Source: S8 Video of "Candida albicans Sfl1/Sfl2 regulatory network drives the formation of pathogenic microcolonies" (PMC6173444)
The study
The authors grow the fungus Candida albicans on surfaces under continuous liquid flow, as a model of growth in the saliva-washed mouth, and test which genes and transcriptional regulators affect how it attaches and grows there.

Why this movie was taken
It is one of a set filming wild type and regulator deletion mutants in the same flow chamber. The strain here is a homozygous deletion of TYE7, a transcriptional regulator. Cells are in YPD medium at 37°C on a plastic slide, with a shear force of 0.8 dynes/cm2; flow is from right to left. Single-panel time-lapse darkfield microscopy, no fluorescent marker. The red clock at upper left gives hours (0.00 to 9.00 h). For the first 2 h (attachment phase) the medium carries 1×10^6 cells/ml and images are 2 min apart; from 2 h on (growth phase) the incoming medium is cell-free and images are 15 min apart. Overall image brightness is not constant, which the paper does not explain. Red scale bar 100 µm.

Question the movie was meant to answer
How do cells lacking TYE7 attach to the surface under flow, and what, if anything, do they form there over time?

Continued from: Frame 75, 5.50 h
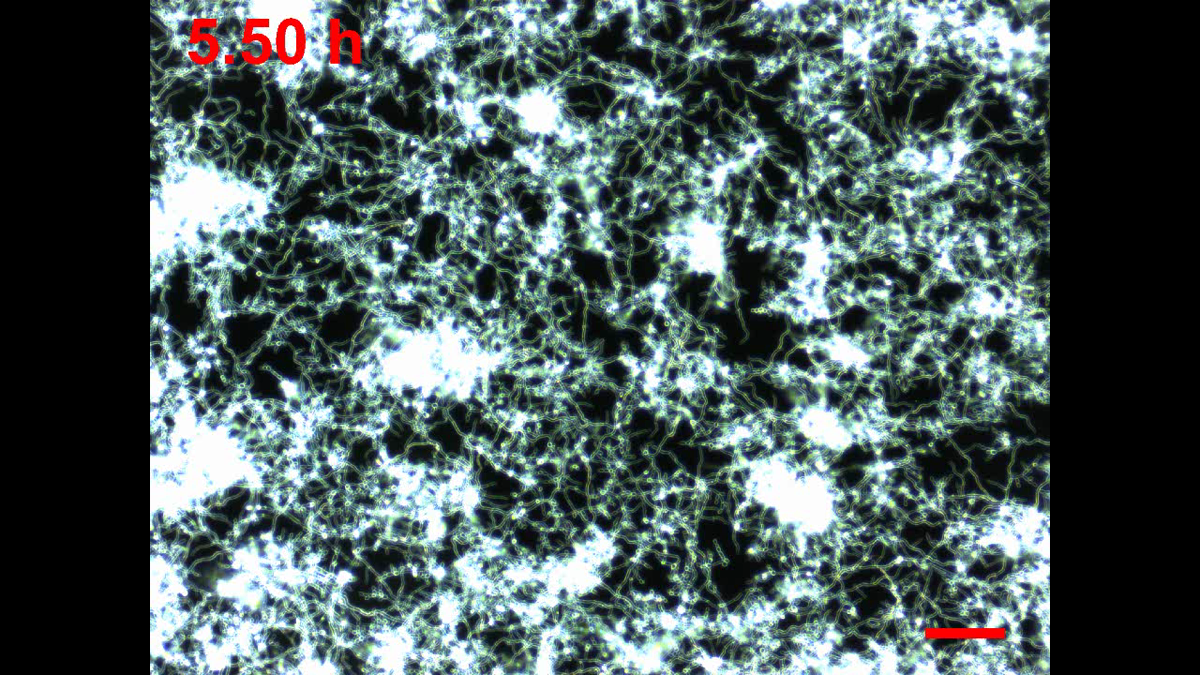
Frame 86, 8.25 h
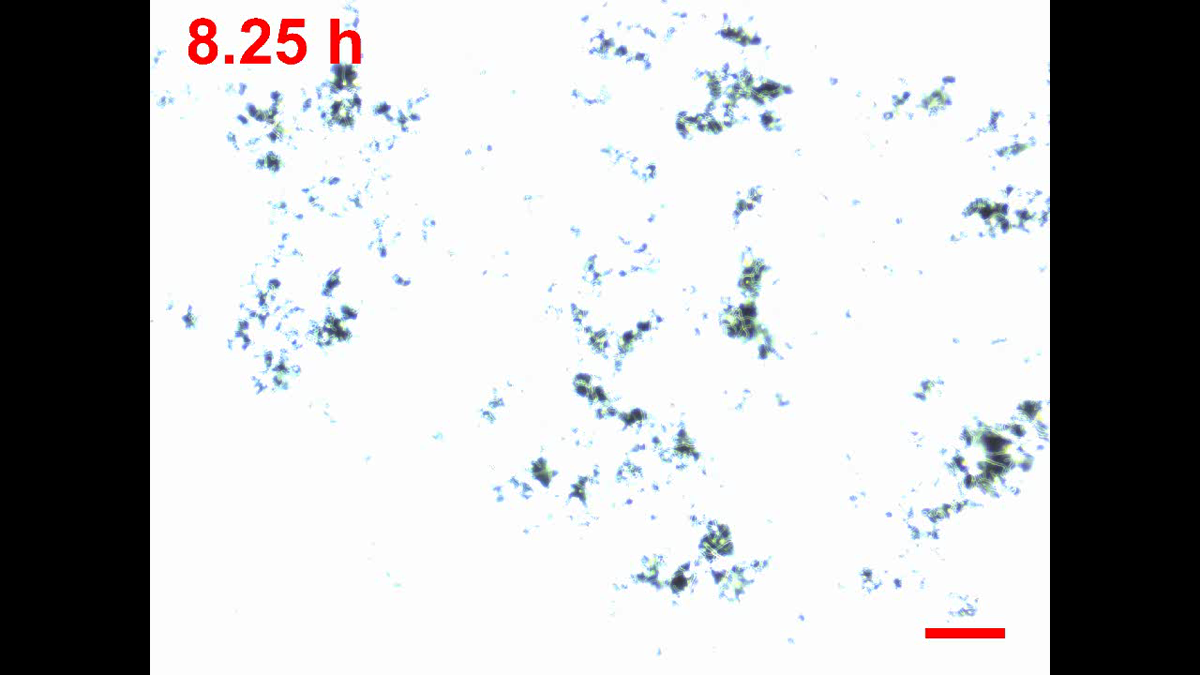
The tye7 mutant closes most gaps in its network and builds a near-continuous biofilm. The large clumps and dense tufts spread outward and merge, and the remaining openings shrink from their edges while keeping their positions. This gradual, widespread infilling under cell-free medium fits proliferation in place, probably hyphal branching plus lateral yeast budding, rather than capture. Hyphae still cross the openings at 7.00 h, and by 8.25 h only small islands of sparse growth remain. At the end of the attachment phase these spots carried only about a quarter of the cover found elsewhere, so the uneven early landing still shapes the late film.

Saturated scatter and glare probably exaggerate coverage and hide thickness, growth form and small losses. No large patch visibly tears away, so cohesion is good enough for net accumulation, and the earlier shedding leaves no lasting hole. Tye7 is not needed for dense growth here: the wild-type movie shows separate colonies over only about 5% of its field at this hour. Gal4, which activates the same glycolytic genes redundantly with Tye7 (PMC11580466), or respiration may meet the energy demand.

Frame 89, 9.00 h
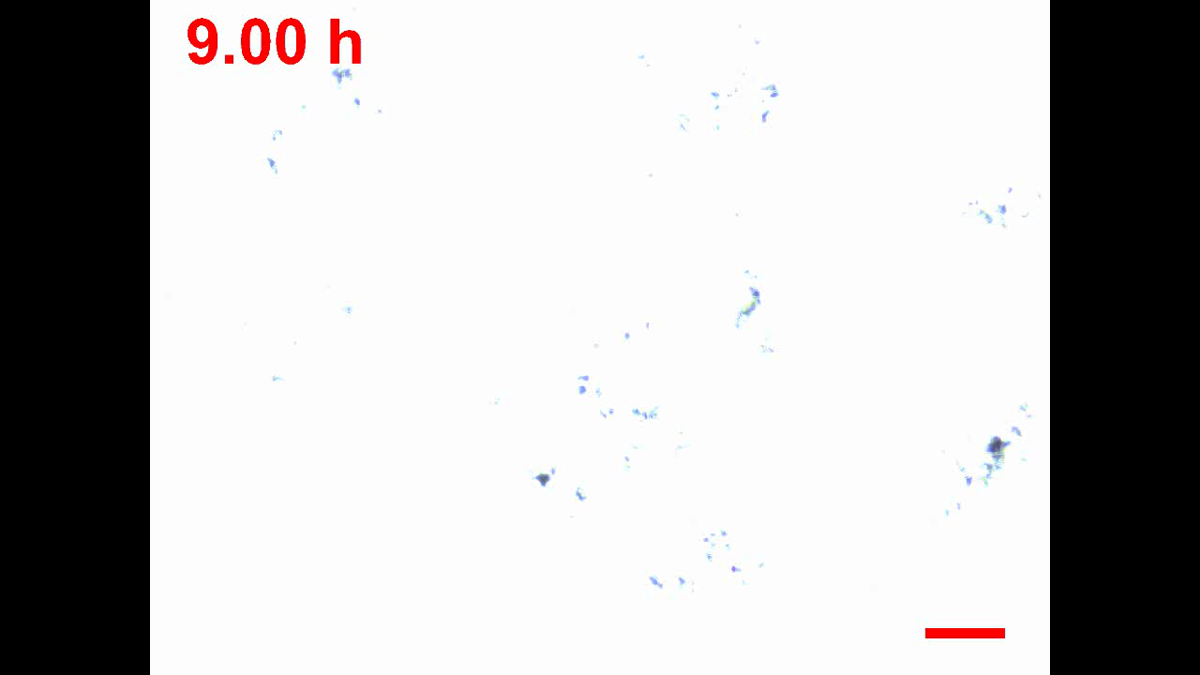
The tye7 mutant completes its apparent cover, with the last openings in the film closing inward at fixed positions. The largest opening, on the upstream side, shrinks from a broad patch with outlying gaps to a small core, and the mid-field one narrows to a thin strip. Fine hyphae still cross the upstream opening at 8.25-8.75 h, so closure probably combines bridging by filaments with continued branching and budding.

Openings shrink together across the surface, which suggests that rising, saturated scatter from thickening biomass also hides gaps; true coverage may lag. No new opening appears, so no large patch seems to have detached down to bare plastic, though losses from upper layers would be invisible.

Without Tye7, cells therefore attach, filament and accumulate into dense biofilm under flow. Set beside the wild-type movie, which still shows scattered colonies at 9.00 h, this is more retention and more growth rather than less. One field per strain cannot say how much is due to Tye7. In low oxygen tye7 mutants overfilament (PMC8807691); that could develop in a thick film but cannot be judged here.

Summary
*Candida* cells first hold to the plastic through wall adhesins, then grow hyphae that are known to carry more adhesins and that interlock into a biofilm. Cells lacking Tye7 complete this sequence under flow. Stationary yeast-form cells increase from about 37 at 0.00 h to about 140 by 0.10 h, too fast for division, so they are captured from the medium. By 0.50 h many carry short germ tubes, which lengthen to about 20-40 µm by 1.60 h while most mother cells stay in place. Meanwhile a few clumps grow in jumps, by capture, and some slip, fold or shed. After 2 h, with cell-free medium, growth dominates: clumps lose about 40% of their dense area between 2.50 and 2.75 h, but nearly all single cells stay, and by 4.25 h hyphae often exceed 80 µm and form an open network, probably with branches and lateral yeast buds. Tufts and clumps then spread and merge, leaving only small gaps at 8.25 h and apparent near-complete cover at 9.00 h, although saturated scatter exaggerates it.

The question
The movie clearly shows that tye7 mutant cells attach quickly, singly and in clumps, and mostly hold against this shear (0.00-0.50 h). They then filament (0.50-1.60 h), form a patchy hyphal network with dense clumps (4.25 h) and build a dense, nearly continuous biofilm (8.25-9.00 h). Tye7 is therefore not essential for any of these steps here. The wild-type movie differs sharply: about 160 cells or groups at 0.50 h against about 440 here, about half of the followed positions still occupied at 2.75 h against more than nine in ten, and separate colonies over only about 5% of the field at 9.00 h. In this movie, losing Tye7 thus goes with more retention and denser growth. How much Tye7 itself contributes stays open: landing depends on the cells delivered in each run, and wild type at 37°C forms large colonies with sparse regions between them (PMC5715965), so one field can mislead. Final thickness, the yeast-to-hypha ratio and small late losses cannot be read, because scatter saturates.

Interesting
1. Most early germ tubes point upstream (about 90% at 0.50-0.87 h). The wild-type movie shows the same bias, so it does not depend on losing Tye7. Drag may orient cells before they germinate, or flow may bias the site of polarity; I am sure of the bias, unsure of the cause. Test: measure tube angles at several shears, without flow and after reversing it.

2. Clumps gain material in jumps and shed it, most of all at 2.50-2.75 h, while single cells mostly stay put. Cell-to-cell bonds may be weaker than cell-to-plastic bonds, or clumps may simply feel more drag. In other strains under flow, strong filamentation lowers detachment and raises biomass (PMC6707306), which may explain why these long-hyphal cells hold. The pattern is clear; the cause and the link to Tye7 are uncertain. Test: step up shear with wild type alongside, and delete *ALS3* or *HWP1* in both backgrounds.

3. The last gaps lie mostly where plastic was sparsely colonised earlier (about a quarter of the cover elsewhere at 1.97 h), so landing may set the later film's layout. I am fairly sure, though saturation hides late structure. Test: vary seeding density or pattern adhesive sites, then map thickness by confocal imaging.

